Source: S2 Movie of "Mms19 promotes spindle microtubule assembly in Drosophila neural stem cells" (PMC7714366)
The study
The authors examine what Mms19 does during mitosis in neuroblasts (neural stem cells) of the Drosophila larval brain, comparing wild type with Mms19P, a loss-of-function mutant carrying a P-element insertion in the third exon of Mms19.

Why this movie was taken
It belongs to the live analysis of mitosis duration and shows a neuroblast in a dissected Mms19P third-instar larval brain; S1 Movie is the wild-type counterpart. The single green channel is EB1::GFP, which binds and tracks the growing plus ends of microtubules. Time 0 is the onset of nuclear envelope breakdown (NEBD), which the authors recognise by GFP signal appearing in the nuclear region. Spinning disk confocal, 63x objective. The methods give z-stacks (2 µm spacing) every 1 min, but the file has 45 frames, so the exact frame interval is unsure; use the printed clock (min). Whether frames are projections or single planes is not stated. Scale bar 5 µm.

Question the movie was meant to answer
How does mitosis proceed in an Mms19P neuroblast, and how long does it take from NEBD onset?

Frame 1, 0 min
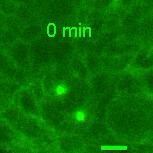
This is a neuroblast, a stem cell of the fly larval brain that normally divides asymmetrically, renewing itself and budding off a small ganglion mother cell. To do so it builds a bipolar spindle: two centrosomes nucleate microtubules, which enter the nuclear space once the envelope opens, capture kinetochores and align the chromosomes. Anaphase follows when the spindle checkpoint is satisfied. EB1::GFP rides growing plus ends, so it reports where microtubules are actively polymerising, not the chromosomes themselves. The experiment asks whether a cell lacking normal Mms19 function can assemble this machine, and how long it takes from NEBD.

The cell is at the prophase–prometaphase transition. Its two centrosomes appear as two compact EB1-rich foci about 6.3 µm apart; the signal concentrates there because many short microtubules are growing out of each. The centrosomes have therefore duplicated and moved apart, but perhaps not fully: in the wild-type S1 cell they are about 8.7 µm apart at 0 min, on opposite sides of the nucleus. Depth or cell size could explain part of that difference. The region between them, probably the nucleus, is still dim, with no spindle fibres crossing it, as expected if the envelope is only beginning to become permeable to EB1 and tubulin. Long astral microtubules are not resolved, and one frame cannot say whether the asters are weaker than in wild type.

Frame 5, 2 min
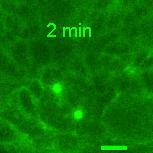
The mutant neuroblast is just starting prometaphase: its centrosomes are probably sending the first microtubules into the opening nuclear space, but there is no spindle yet. A faint EB1 streak extends from one centrosome over the second minute and is still there at 2 min, with a weaker hint of one from its partner. These streaks are probably small groups of plus ends exploring for kinetochores, with EB1 marking their growing tips.

Both streaks lean toward the dim area on one side of the line joining the centrosomes, so the nucleus probably lies partly beside that line rather than strictly between the centrosomes, as I first suggested. The poles stay about 6.3–6.9 µm apart and drift together slightly, which could be tissue movement. They are therefore not yet being pushed apart measurably. Both remain compact and bright, so microtubule nucleation persists. The wild-type S1 cell already has EB1 filling the space between its poles at 1 min and poles about 12 µm apart at 2 min, so spindle assembly here is already behind that one cell.

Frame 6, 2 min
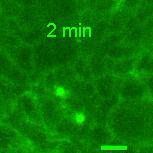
The neuroblast is probably beginning to lay microtubules between its centrosomes, the first hint of a spindle, though still well short of a bipolar one. The separate EB1 streaks have given way to a faint, patchy band that runs from below one centrosome toward its partner, lying just to one side of the line joining them. The likely cause is that more growing plus ends now enter the opened nuclear space from both poles, some perhaps stabilised by chromosomes or by overlapping with microtubules from the opposite pole. EB1 alone cannot show kinetochore attachment.

The centrosomes stay about 6.3 µm apart and equally compact, so no net outward force on the poles is evident. They shift together, and the outlines of neighbouring cells change too, so tissue or focus drift could account for some of the new signal. The clock still reads 2 min, so this small step says nothing yet about a delay.

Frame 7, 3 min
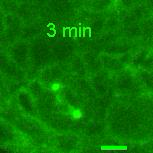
The two centrosomes now appear to be growing microtubules toward each other, so the neuroblast has the first outline of two half-spindles but not a joined spindle. The patchy band has resolved into a short EB1-rich segment just inside one pole and a wedge leaving the other toward its partner, with a dimmer gap between them. Growing plus ends are therefore concentrating on the inward side of each aster. Probably microtubules that meet chromosomes, or nucleate near them, are stabilised there, while those growing outward turn over faster; the chromosomes may occupy the gap, but EB1 does not show them.

A fainter fan from the second pole still leans to one side, so the array is not yet focused along a single axis. The poles are about 6.5 µm apart, unchanged within measurement error. Both poles shift together again, as would happen with tissue drift, and the first looks slightly smaller, perhaps from focus. Spindle assembly is progressing, but slowly beside the wild-type S1 cell, which has a full-length spindle by 2–3 min. Whether that reflects Mms19 loss cannot be judged from two cells.

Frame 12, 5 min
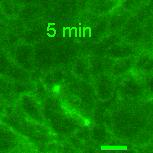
The mutant neuroblast has joined its two half-spindles into a bipolar prometaphase spindle, and the poles are now being driven apart. EB1 fills the former gap with a continuous, brighter band, so many plus ends are growing in the spindle interior. Pole separation rises from about 6.5 to 8.6 µm, mostly between 3 and 4 min, then nearly levels off. In other cells, kinesin-5 sliding of overlapping antiparallel microtubules, helped by cortical dynein pulling on asters, produces such elongation; either could act here. A levelling-off would fit these forces meeting inward ones, though a spindle tilting into the imaging plane could exaggerate the lengthening.

The array first looks broad and loose, then narrows along the pole-to-pole axis, probably as microtubules are bundled. By 5 min it meets one pole but stays dim beside the other, which could reflect tilt or fewer growing ends there; the wild-type S1 spindle also has a dim stretch beside one pole. Chromosome alignment remains unseen, and this is not evidence of anaphase. This cell can therefore build a bipolar spindle, but takes about 4–5 min, whereas the S1 cell has a joined spindle at 1 min and nearly full length at 2 min. A lag of a few minutes is thus already present at assembly, in this pair of cells.

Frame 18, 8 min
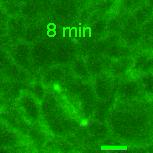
The mutant neuroblast's spindle has settled into a steady, bipolar state: the poles stay 8.5–8.9 µm apart from 5 to 8 min, so the earlier elongation has stopped. Outward sliding and cortical pulling are probably now balanced by inward forces, including tension across paired kinetochores. EB1 persists between the poles, so plus ends are still growing within a spindle of constant length.

By about 6 min the EB1 band spreads toward the pole it had barely reached, then forms a straighter spindle, broad in the middle and tapering toward both poles. The weak half has therefore filled in, although a slight change in tilt could contribute. The axis turns only about 5°, mostly by 6 min, too little to separate cortical alignment from tissue movement.

The shape fits late prometaphase or metaphase, but chromosome alignment is unseen. No anaphase is evident at 8 min, when the wild-type S1 cell is already elongating with a fading spindle body. Other wild-type neuroblasts average 9–10 min to anaphase (PMC4058087, PMC5155540), so the mutant lags its control movie but is not yet outside the wild-type range.

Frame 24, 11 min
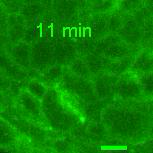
The mutant neuroblast is still holding a metaphase-like spindle, but is packing more growing microtubules into it. The spindle body widens at about 9 min, then brightens through 10 and 11 min, with EB1 strongest along one side. New microtubules probably branch from existing ones through augmin or nucleate near chromosomes, although a shift in focal depth could add to the effect.

The poles draw gradually closer, from about 8.5 to 7.9 µm between 8 and 11 min. Inward forces may have gained a little on outward sliding, but slight tilting would look the same; the wild-type S1 spindle also shortens a little before anaphase. Both EB1 foci weaken, and one is faint by 11 min. Its loss from focus is possible, but weakening foci beside a brightening body also occur in S1 within 5 min of NEBD. This is therefore probably the normal shift of growing ends from asters to spindle, happening more slowly.

No pole-to-pole elongation or clearing between separating half-spindles marks anaphase. At 11 min the cell is past S1's anaphase at about 8 min and past the usual 9–10 min of other wild-type neuroblasts (PMC4058087, PMC5155540), so a delay is becoming likely; whether the spindle checkpoint is holding it cannot be seen with EB1.

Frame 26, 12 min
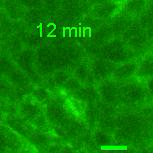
The mutant neuroblast is still in a metaphase-like state at 12 min, with a single EB1-rich spindle and no sign of chromosome separation. The spindle body first looks broader and more evenly filled, with both poles still about 8 µm apart. Then one pole brightens while its partner fades into a dim, tapering end, the reverse of 11 min. The pole that was faint then has therefore not lost its ability to nucleate microtubules, which favours focus as the cause of its earlier dimming.

The visible spindle now spans only about 7 µm, but the neighbouring cells have shifted and changed outline too, so tilt or movement through the focal plane explains this better than collapse. A thin dim gap beside the bright pole probably separates its aster from the spindle body, and is not an anaphase midzone. Plus ends keep growing inside the spindle, so it remains dynamic while the cell waits. A delay is slightly more plausible, but its cause stays unseen.

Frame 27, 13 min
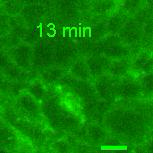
The mutant neuroblast still holds a bipolar, metaphase-like spindle at 13 min. Its second pole, only a dim taper a minute ago, is again a distinct EB1 spot. The poles are about 7.5 µm apart, close to the separation at the start of the previous minute. This return supports tilt or focus, rather than spindle collapse, as the reason for the shorter outline at 12 min. It is also not anaphase elongation, since the spindle remains shorter than its earlier 8.5–8.9 µm.

EB1 is concentrated in the broad middle of the spindle, where many plus ends are still growing, and narrows to a thin strand leading to the second pole. If chromosomes were separating, the half-spindles should part and a midzone form between them; neither is visible. The dim gap beside the first pole persists, as expected for an aster set slightly apart from the spindle body.

Spindle maintenance therefore looks intact while the wait lengthens beyond the usual wild-type range. Incomplete chromosome attachment could keep the checkpoint active, but that is a guess.

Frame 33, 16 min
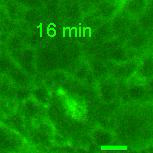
The mutant neuroblast is still maintaining a metaphase-like spindle at 16 min, with no sign of anaphase. Its poles sit about 7.8–7.9 µm apart through 14 and 15 min, essentially as at 13 min and still below the 8.5–8.9 µm of 5–8 min. There is therefore no anaphase elongation. EB1 fills a broad spindle body that tapers to both poles and is now about as bright as it has been, so plus-end growth continues, probably balancing depolymerisation as the spindle holds its length.

At 16 min one centrosome is bright, but the opposite half-spindle ends bluntly about 6.5 µm away without a visible pole. Neighbouring cells shift and change outline at the same step, as at 12 min, so the second pole has probably left focus rather than disassembled; one frame cannot exclude real loss.

The wait now clearly exceeds both the wild-type S1 cell, in anaphase by about 8 min, and the 9–10 min average of other wild-type neuroblasts (PMC4058087, PMC5155540). An unsatisfied checkpoint remains a plausible guess, since chromosome attachment is unseen.

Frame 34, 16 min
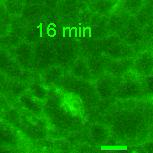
The mutant neuroblast is still holding a single metaphase-like spindle. What changed is which end of it can be seen. The half-spindle that ended bluntly a moment ago now narrows to a faint tip, about 7.5 µm from the opposite pole. That pole, until now a compact bright EB1 focus, has dimmed to a weak patch. Neighbouring cells change outline at the same step, so the spindle has probably tilted or shifted through focus. The tip's return weakens the possibility, left open in my last note, that the second half-spindle was really lost, although no distinct centrosome is visible there yet. Reduced nucleation at the dimmed pole cannot be excluded.

EB1 stays concentrated in one broad, continuous spindle body, so plus ends keep growing there. The half-spindles have not parted and no midzone has formed, as would be expected in anaphase. The clock still reads 16 min, so this step adds little to the measured delay, and its cause remains unseen.

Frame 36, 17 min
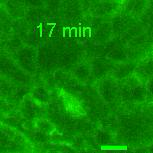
The mutant neuroblast is still in a metaphase-like state at 17 min, with one continuous EB1-rich spindle body and no parting of half-spindles or midzone to mark anaphase. Plus ends therefore keep growing within it while the cell waits.

The visible array changes from a spindle tapering at both ends to a wedge about 6.5 µm long. One end narrows to a bright tip, while the other is broad and blunt, having lost the faint tip still seen at 16 min. The weak patch beyond the bright tip, which I read as that side's centrosome, also fades. The bright tip is therefore probably where the spindle's own microtubules converge, not the returning aster.

The spindle has more likely tilted or shifted than shortened, because compact EB1 structures come into view in adjacent cells at the same step. Real defocusing of the blunt pole cannot be excluded. The delay lengthens, but its cause remains unseen.

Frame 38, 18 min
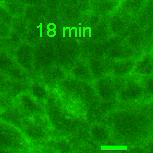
The mutant neuroblast is probably still in a metaphase-like state at 18 min, but its spindle has begun to fade. It remains one continuous body along the same axis, with no parted half-spindles or midzone to mark anaphase.

The spindle first looks slimmer, and a faint EB1 strand reappears beyond its narrow tip. The whole array then fades and its edges blur. The strand lies where I placed that side's centrosome, so some aster microtubules probably persist there, which weakens the idea that this pole was lost. Counting the strand, the array spans roughly 9–10 µm, but it belongs to an aster coming back into view and is not evidence of anaphase elongation; the main body stays near 7.5 µm.

Two causes remain open. Compact EB1 structures in adjacent cells fade at the same time, so focus is changing. Yet the surrounding tissue returns closer to its appearance at 14–16 min, while the spindle gets dimmer and the EB1-poor cytoplasm around it is unchanged. Growing plus ends may therefore really be decreasing, as they do in the wild-type S1 cell just before anaphase. The delay continues, although an early anaphase change could be hidden in this blurred view.

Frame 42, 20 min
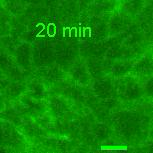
The mutant neuroblast's spindle fades from view between 19 and 20 min, so its mitotic stage can no longer be read with confidence. At 19 min the spindle is still an elongated body with a brighter EB1 patch at its narrow end. It then dims quickly, most strongly in the broad half, and separates into faint strands running along its axis; by 20 min only parts of these remain.

There are two plausible readings. The cell may be entering anaphase or leaving mitosis, when cyclin B loss reorganises microtubules. The fall in EB1 supports this: it starts while the EB1-poor cytoplasm still surrounds the spindle, so the cell has not simply left the plane, and in the wild-type S1 cell a similar dimming and loosening into strands accompanies anaphase. Against it, the S1 poles stay visible and move apart to about 14–15 µm, whereas here neither pole is seen, and I find no parted half-spindles or furrow. Alternatively, the spindle may have tilted or drifted out of focus, since an EB1-rich rod about 4 µm long is clear in adjacent tissue over the same minutes. Other nearby structures stay visible, so this is not general bleaching.

The last recognisable metaphase-like spindle is therefore at about 18–19 min, roughly twice the usual wild-type wait. Anaphase onset around this time is possible but not shown.

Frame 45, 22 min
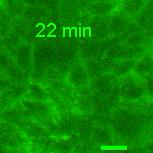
The mutant neuroblast has no recognisable spindle from 20 to 22 min, so the movie ends without showing clearly how its mitosis finished. At 21 min a short EB1 bar, about 3 µm long, lies along the former spindle axis, and a compact spot brightens at the cell's edge; both are gone half a minute later. The bar could be a remnant of a central spindle, but it is too brief and faint to identify. The EB1-rich rod in adjacent tissue persists, so microtubule growth can still be detected nearby.

The EB1-poor cytoplasm that surrounded the spindle is also lost by 21–22 min, replaced by diffuse and patchy EB1. The neuroblast itself has therefore probably slipped from the imaged plane or changed shape, so the missing spindle at the end cannot be taken as proof of mitotic exit. I see no parted half-spindles, furrow or paired daughter nuclei to settle it.

Taken together, this cell built a bipolar spindle by about 4–5 min, later than the wild-type S1 cell, and kept a metaphase-like one until about 18–19 min. Assembly is thus slowed by a few minutes, and most of the extra time is spent before anaphase. Faulty attachment prolonging checkpoint signalling is one possible cause, but EB1 cannot test it.

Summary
A dividing neuroblast needs two microtubule-nucleating centrosomes, a bipolar spindle that attaches the chromosomes, and a checkpoint that holds anaphase until attachment is complete. EB1::GFP reports only growing plus ends. This Mms19P neuroblast entered mitosis with two EB1-rich centrosomes about 6.3 µm apart (0 min), closer than the 8.7 µm in the wild-type S1 cell. Faint streaks of growing microtubules appeared at 1–2 min, and half-spindles took shape between the poles at 3 min. By 4–5 min they had joined into a bipolar spindle, with poles 8.5–8.9 µm apart, probably through motor sliding and cortical pulling. Pole separation then held steady to 8 min. From about 9 min the spindle body became broader and brighter in EB1, the centrosomal foci weakened, and the poles drew in to 7.5–7.9 µm. A metaphase-like spindle persisted until about 18–19 min, though its poles came and went, partly with brief shifts of the whole field. EB1 in the spindle fell steadily from 17 to 20 min, and the cell's outline was lost by 21–22 min.

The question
The movie answers the question partly. The mutant cell builds a bipolar spindle, but by 4–5 min, whereas the S1 cell has a joined spindle at 1 min and poles 12 µm apart at 2 min. Frames from 8 to about 18 min show a long metaphase-like state without anaphase. The S1 cell is in anaphase by about 8 min, and other wild-type neuroblasts average 9–10 min from NEBD to anaphase (PMC4058087, PMC5155540). This cell therefore waits at least about 18 min, roughly twice as long, with a small part of the lag arising during assembly. The end point is unclear: the fading at 18–20 min resembles the spindle dimming that accompanies wild-type anaphase, but no pole separation, furrow or daughter cells are visible, and focus drift contributes at the end. The cause is unseen. Earlier work suggests that Mms19 helps Cdk7 act as a Cdk1-activating kinase, and found spindle and segregation defects when it is reduced (PMC5825849). One mutant and one wild-type cell cannot establish the size of the effect.

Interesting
1. The usual shift of EB1 from centrosomes to spindle body seems stretched in time. In S1 the body is brightest at about 5 min and fades by 7–8 min; here it brightens until about 16 min and fades from 17 to 20 min. The sequence may be normal but slow. Confidence is moderate, because focus changes. Test: measure EB1 and γ-tubulin in full z-stacks of many mutant, wild-type and rescued cells.

2. The centrosomes start close together and the spindle stays short: at most 8.9 µm, against about 12 µm in S1. Incomplete centrosome migration before NEBD or weaker outward or astral forces could cause both. Confidence is low, because tilt and cell size also matter. A dim gap beside one pole, in contrast, also occurs in S1 and is not evidence of a detached centrosome. Test: track poles in three dimensions and scale spindle length to cell size.

3. The spindle shortens slightly while waiting, from about 8.5–8.9 µm at 5–8 min to 7.5–7.9 µm at 13–15 min, without recovering. S1 also shortens a little before anaphase, so this may be a normal feature prolonged by the wait. Confidence is low. Test: follow labelled kinetochores and remove Mad2, to see whether the delay depends on the checkpoint.

